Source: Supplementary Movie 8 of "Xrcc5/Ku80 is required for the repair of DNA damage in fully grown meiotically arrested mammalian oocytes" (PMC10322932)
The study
The authors delete Xrcc5, which encodes the DNA end-joining protein Ku80, specifically in mouse oocytes (Xrcc5 fl/fl; Gdf9 cre/+). They expose fully grown germinal vesicle (GV)-stage oocytes to etoposide, which causes DNA double-strand breaks, and compare them with wild-type oocytes.

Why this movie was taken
It is one of a series covering both genotypes and several etoposide doses. It shows Xrcc5-cKO oocytes given 50 µg/ml etoposide for 3 h while held in meiotic arrest with IBMX, then washed, released from arrest and filmed during in vitro maturation. The view is a single greyscale bright-field panel with many denuded oocytes in one field; no fluorescent marker is visible in the supplied frames. Images were taken every 5 min; the file contains many repeated frames. No clock or scale bar is visible. The dark curved band at the left is not identified in the paper.

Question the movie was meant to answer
After this treatment, do oocytes lacking Ku80 undergo germinal vesicle breakdown (loss of the nuclear membrane), if so when, and what does their overall morphology look like over time?

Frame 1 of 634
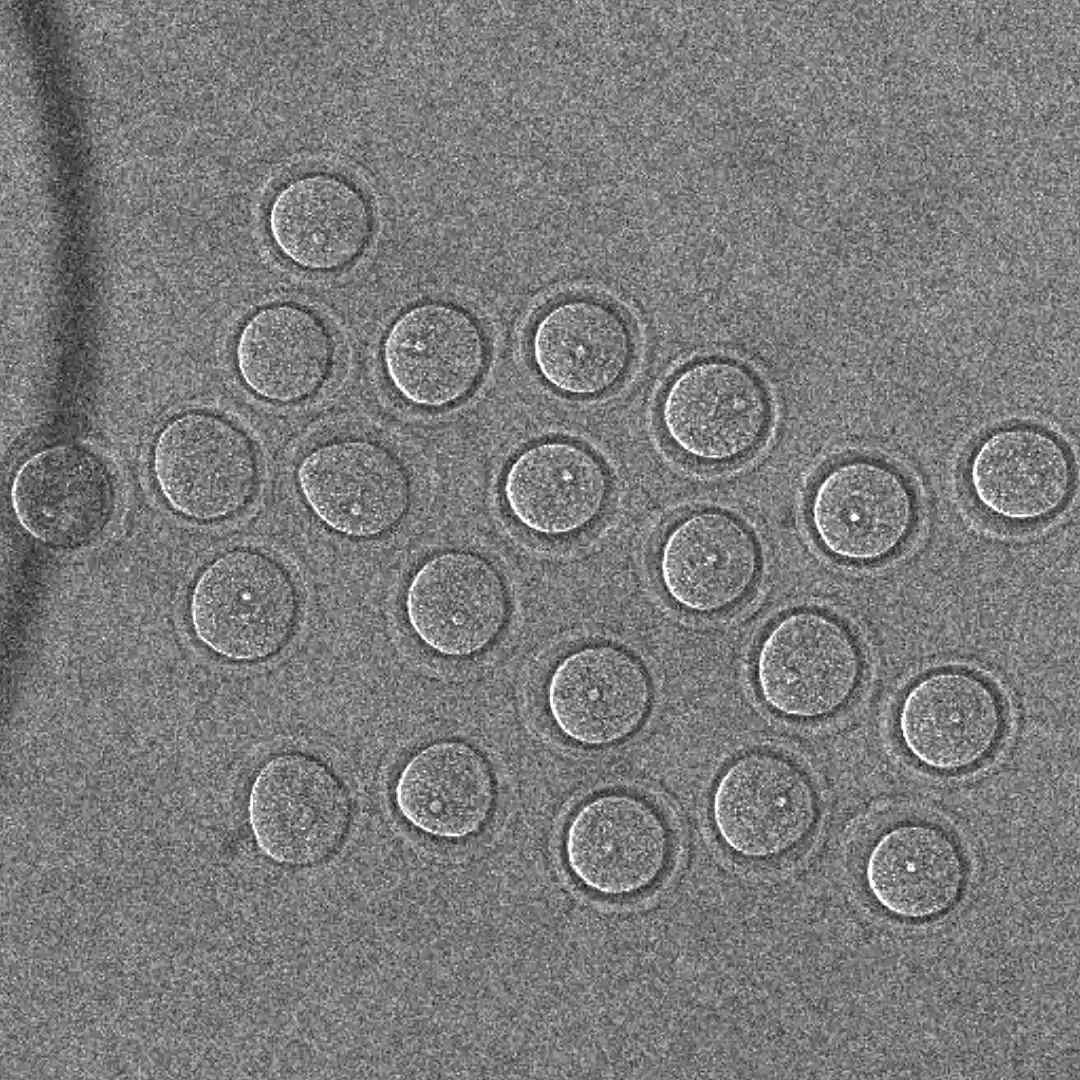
These are about 22 fully grown mouse oocytes, stripped of cumulus cells and each enclosed in its zona pellucida. Each entered the experiment arrested in prophase of meiosis I, its chromosomes held in a large nucleus, the germinal vesicle (GV). High cAMP maintains that arrest: PKA keeps CDK1 inhibited, and IBMX preserves cAMP by blocking its breakdown. After washout, cAMP normally falls, CDC25B activates CDK1–cyclin B, and the nuclear envelope breaks down, typically within a couple of hours in healthy oocytes.

Etoposide traps topoisomerase II on DNA, leaving double-strand breaks. Ku80, with Ku70, normally caps broken ends and recruits DNA-PKcs for end joining; these oocytes lack it. The movie probes whether they still resume meiosis with that damage, or whether a checkpoint, known from other work to restrain CDK1 when oocyte damage is severe, holds them back.

Most oocytes still appear to be at the GV stage: many contain one compact, refractile nucleolus, which disperses around breakdown. The envelope itself is barely resolved, and in the few cells without a clear nucleolus it may simply lie out of focus. The cells are mostly round and intact, with no fragmentation or clear polar bodies, so the damage has caused no gross structural collapse yet.

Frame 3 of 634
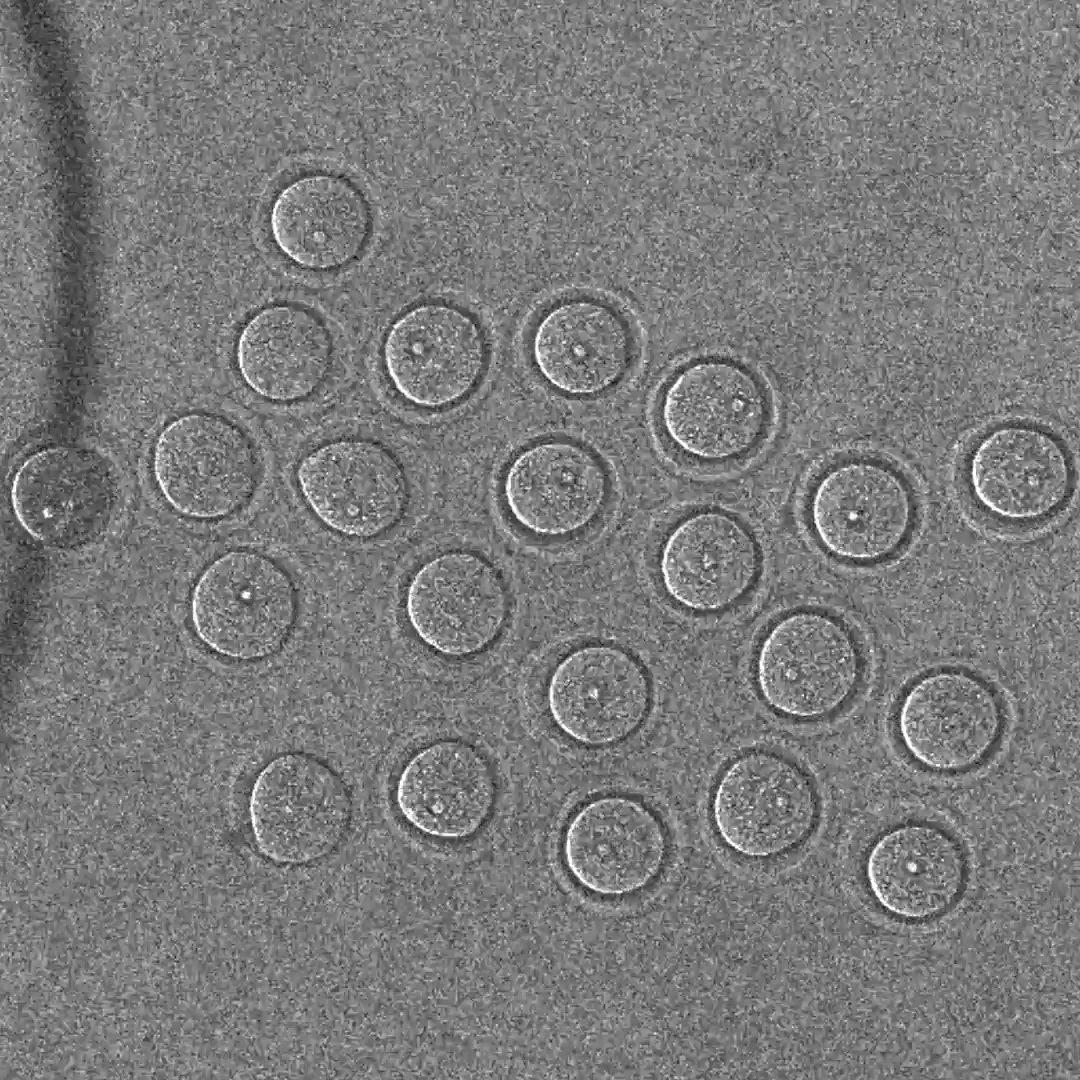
The oocytes remain in prophase arrest, with no convincing germinal vesicle breakdown. Most keep a single nucleolus in nearly the same place, so their nuclei are probably still intact. With repeated frames, this interval covers at most about 10 minutes, too short for most to resume meiosis even if CDK1–cyclin B has begun to activate after washout.

In the oocyte at the dark band, and in several others, the nucleolus has become clearer. This supports the earlier suspicion that an indistinct nucleolus often lay out of focus. In one oocyte near the middle of the group, the nucleolus has faded. That could be early dispersal, but nucleoli sharpen elsewhere at the same time, so a small change in focus or nuclear depth is likelier; it counts as breakdown only if the loss persists.

Cell outlines are unchanged, with no shrinkage or fragmentation. The stillness does not yet show a DNA-damage checkpoint, because healthy oocytes would also look like this so soon after release.

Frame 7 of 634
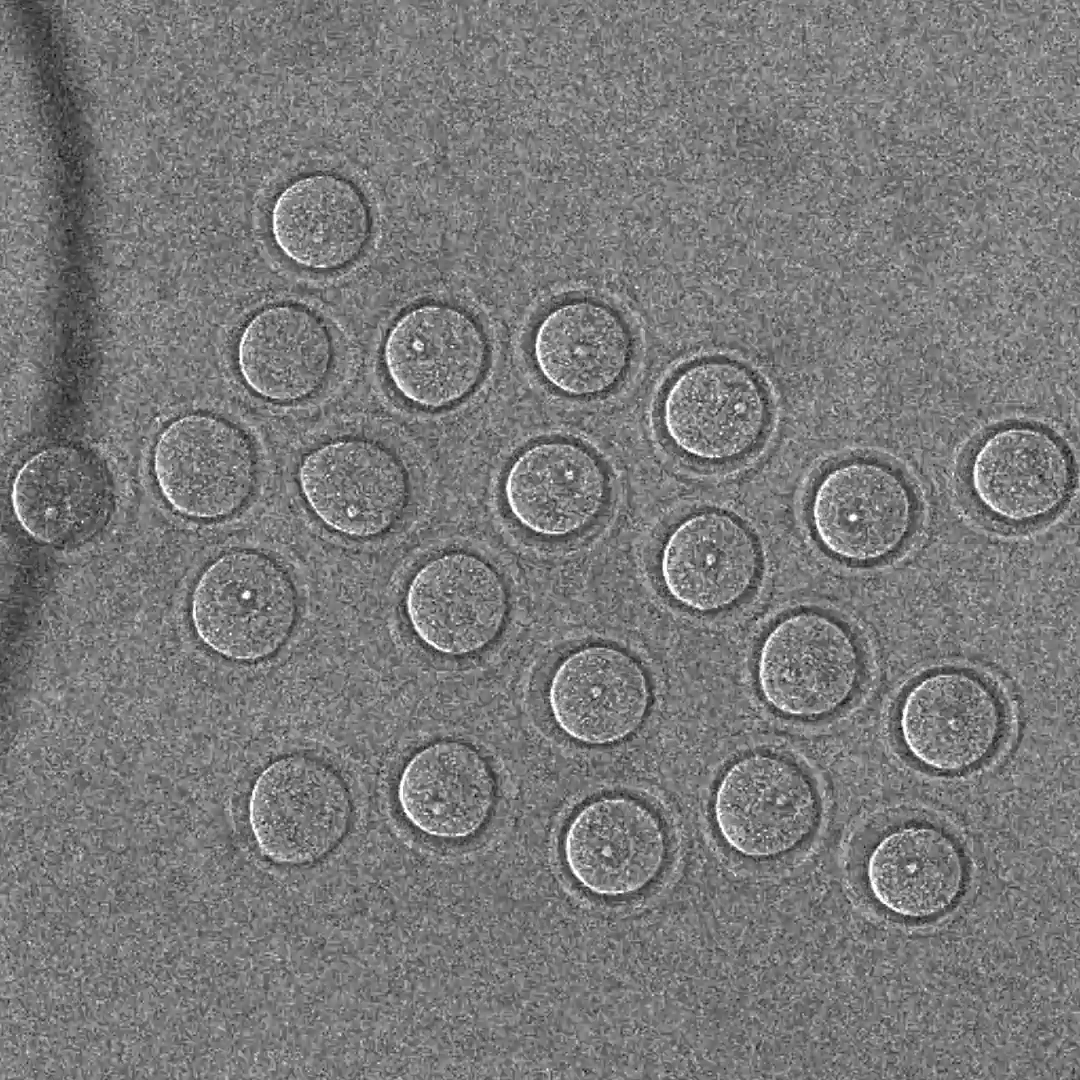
The oocytes still show no clear meiotic resumption: most keep a compact nucleolus close to its earlier position, implying that their germinal vesicles remain intact. The nucleolus has become harder to see in the oocyte farthest from the main cluster and in one toward the opposite side. It has sharpened in several others, including a central oocyte where it had looked diffuse. A diffuse nucleolus is therefore not, by itself, evidence of dispersal.

The mixed changes could reflect a small focus shift, or nuclei and nucleoli moving in depth. In other mouse-oocyte studies, actin-driven cytoplasmic activity jostles the nucleus even during prophase arrest. The two fading nucleoli remain candidates for early breakdown, but only sustained loss would support it.

Cell size and zona outlines are stable, so no acute death is visible. With at most 20 minutes elapsed, continued arrest cannot yet be attributed to DNA damage or to missing Ku80.

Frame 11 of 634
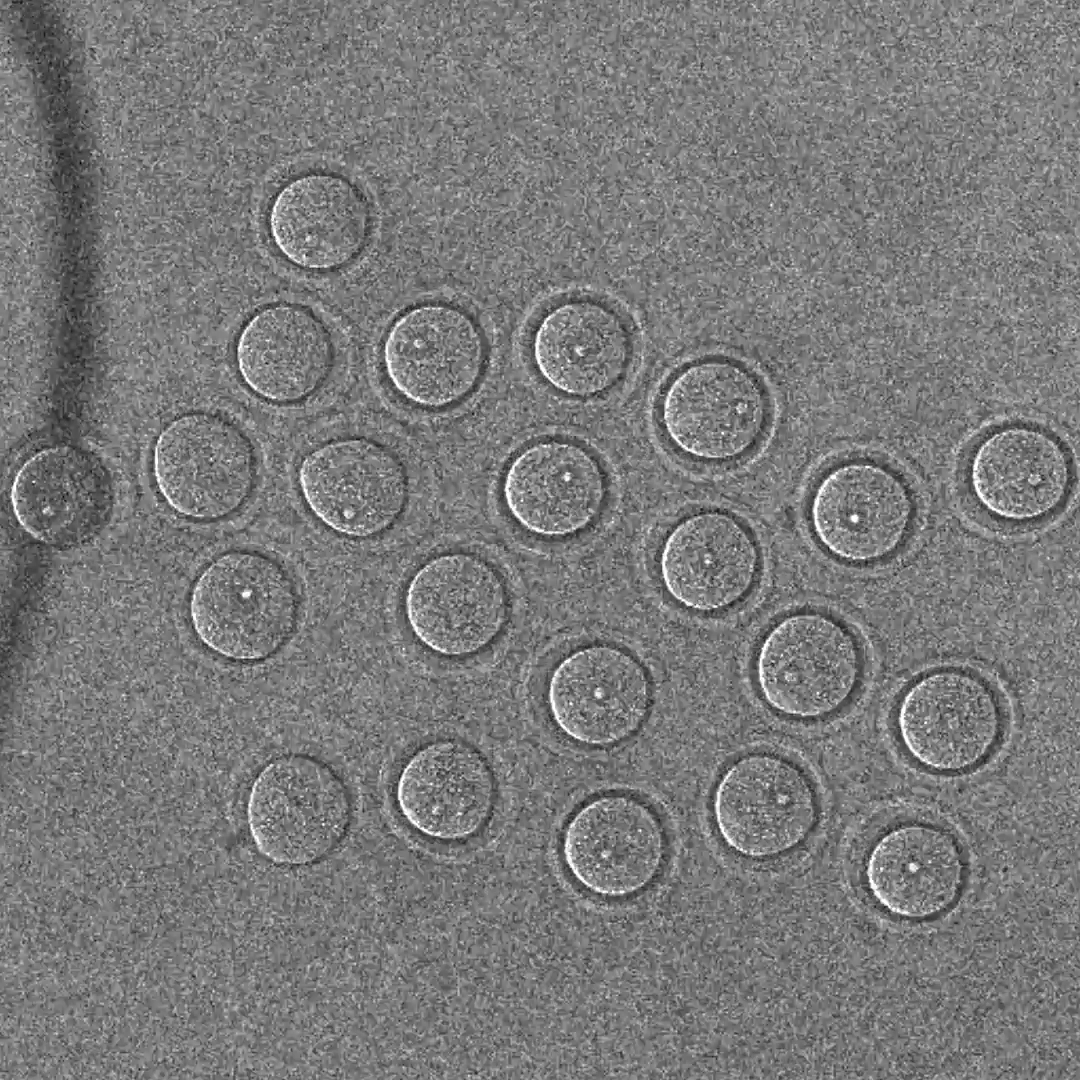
The oocytes remain mostly in prophase arrest, and one suspected breakdown now looks wrong. The oocyte farthest from the main cluster again shows a faint, rounded nucleolus, so its earlier fading was not sustained dispersal and it can be dropped as a candidate. On the opposite side, the outermost oocyte shows a small nucleolus-like spot, but several neighbours still lack a clear one and their stage stays unresolved.

The nucleolus is now hard to see in one oocyte at the outer edge of the group, where it had been visible, and it has dimmed but kept its place in another. Other nucleoli remain compact or sharpen over the same interval, so movement in depth or slight defocus is likelier than dissolution. CDK1 may be activating beneath this stillness, but bright-field cannot report that. The cells keep their size and smooth outlines, so the etoposide damage has still caused no visible collapse.

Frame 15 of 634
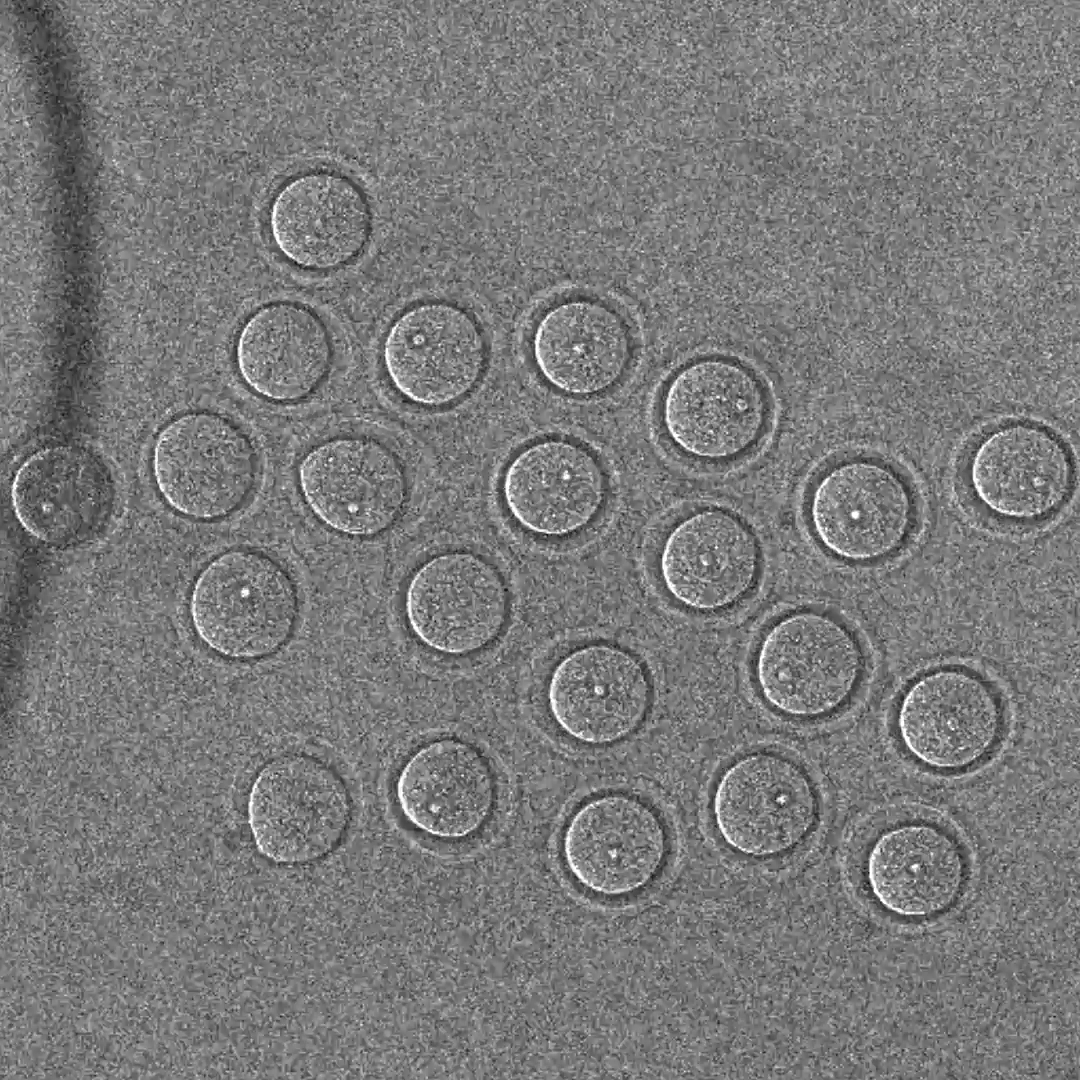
Most oocytes still keep a compact nucleolus, so CDK1 has probably not yet reached the activity that disassembles the nucleolus and nuclear envelope. Several nucleoli are clearer than before, including the one in the slightly flattened oocyte. One outer-edge oocyte that lacked a clear nucleolus now shows a faint, ring-like one. A nucleolus dispersed at breakdown would not be expected to re-form while CDK1 is rising, so that earlier loss was most likely the nucleus shifting in depth or a focus change.

The solitary oocyte at one tip of the group is a new candidate for breakdown, because its off-centre nucleolus has faded almost completely. Others have only dimmed in place while neighbours sharpened, so this single loss still needs to persist.

The oocytes remain intact and unfragmented. Only about 20 minutes of filming have passed, counting the distinct images at 5 minutes each, so healthy oocytes could still be in prophase too and this does not yet show a checkpoint or an effect of losing Ku80.

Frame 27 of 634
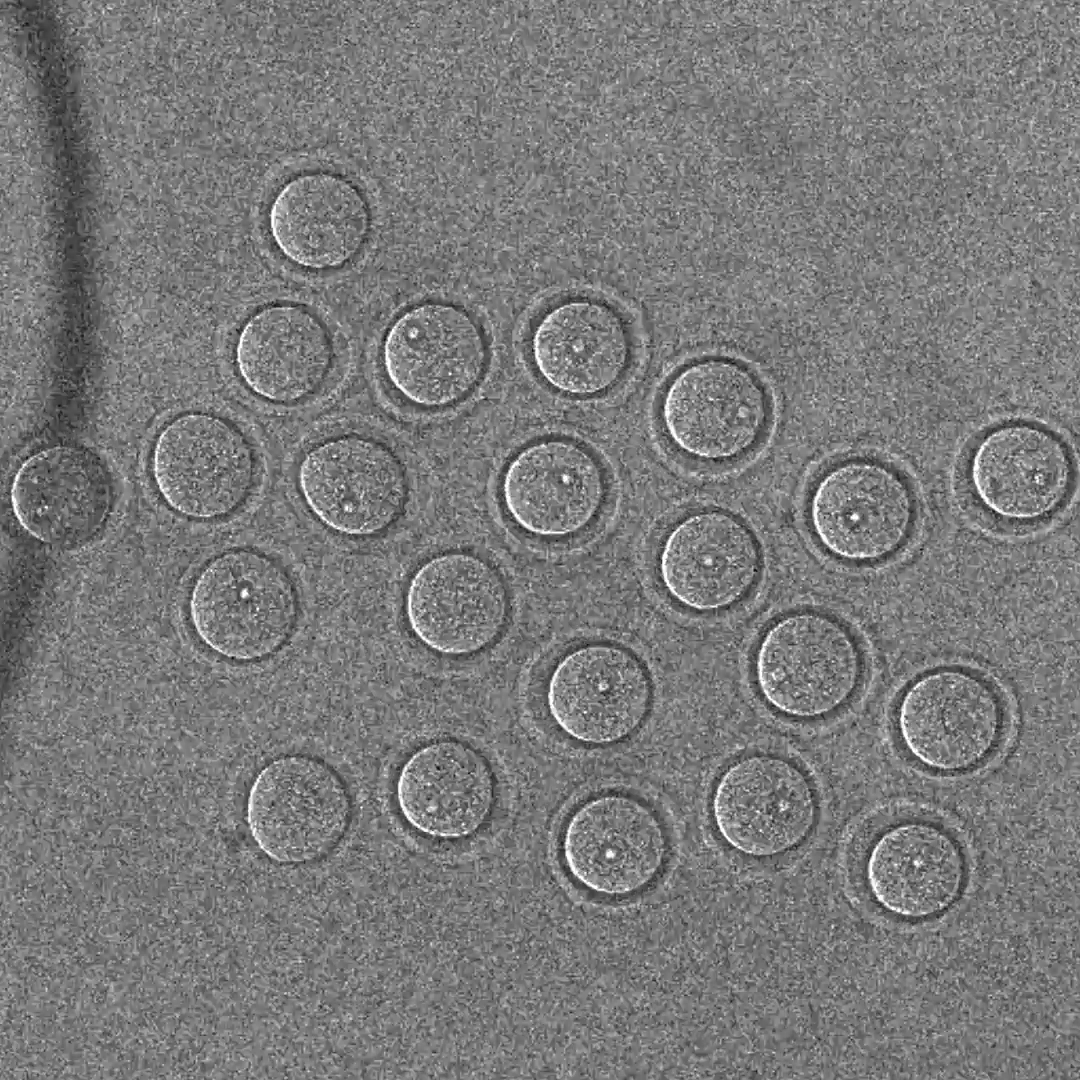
The oocytes remain in prophase I, with no sustained nucleolar loss that would indicate germinal vesicle breakdown. Most keep one compact nucleolus within a few micrometres of its earlier place. Small shifts and alternating sharp, pale or ring-like appearances suggest that intact nuclei are moving slightly in depth, perhaps jostled by cytoplasmic actin, or that focus is drifting.

The solitary oocyte at the tip no longer supports breakdown: its off-centre nucleolus became visible again during this interval, so its earlier disappearance was probably optical. The nucleolus has become hard to see in one outer-edge oocyte, but it was already faint. A few others never show one clearly, so their stage remains uncertain.

Smooth, unfragmented cells argue against rapid death. About 35 minutes have been filmed, so the delay does not yet distinguish DNA-damage arrest from the normal lag before CDK1 activation.

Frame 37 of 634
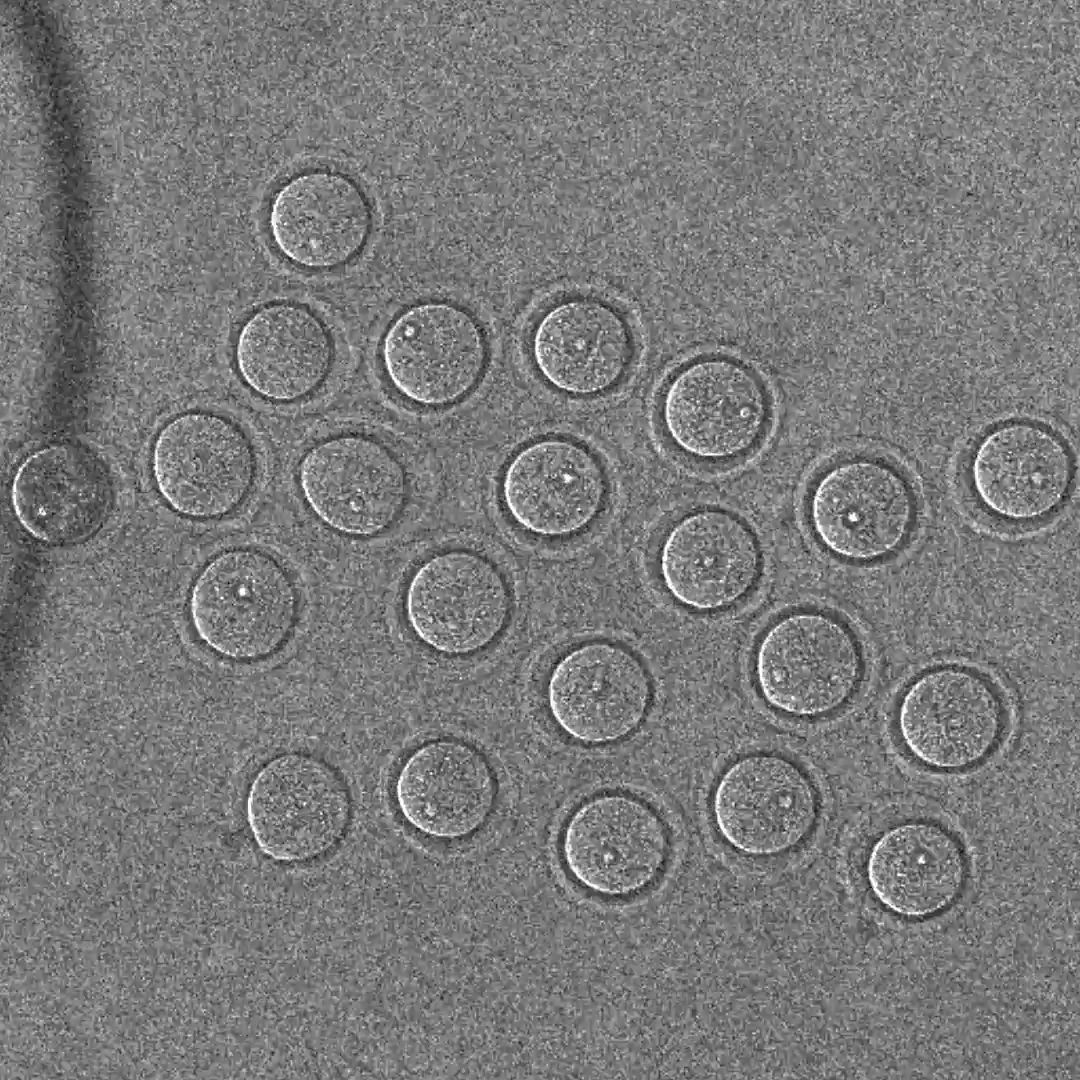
The oocytes still hold prophase arrest, and the evidence for intact nuclei has strengthened. In the solitary oocyte at the tip, the nucleolus is now a distinct spot close to the cortex, confirming that its earlier fading was not dispersal. Two more off-centre nucleoli, toward the opposite side of the group, have sharpened into rings. Others, including one in the lower-middle oocytes, have dimmed in place, a mixture that fits depth or focus changes better than nucleolar disassembly.

Several nucleoli lie so near the cortex that their germinal vesicles are probably eccentric too. In other work, actin-driven activity in the cytoplasm centres the mouse oocyte nucleus, and centring matters for developmental success (PMC7054987); this movie cannot say whether damage or Ku80 loss contributes.

The oocytes remain unfragmented; one at the lower edge looks slightly flattened, too subtle to call shrinkage. A few still lack a clear nucleolus. About 45 minutes have been filmed, so checkpoint arrest remains possible but unproven.

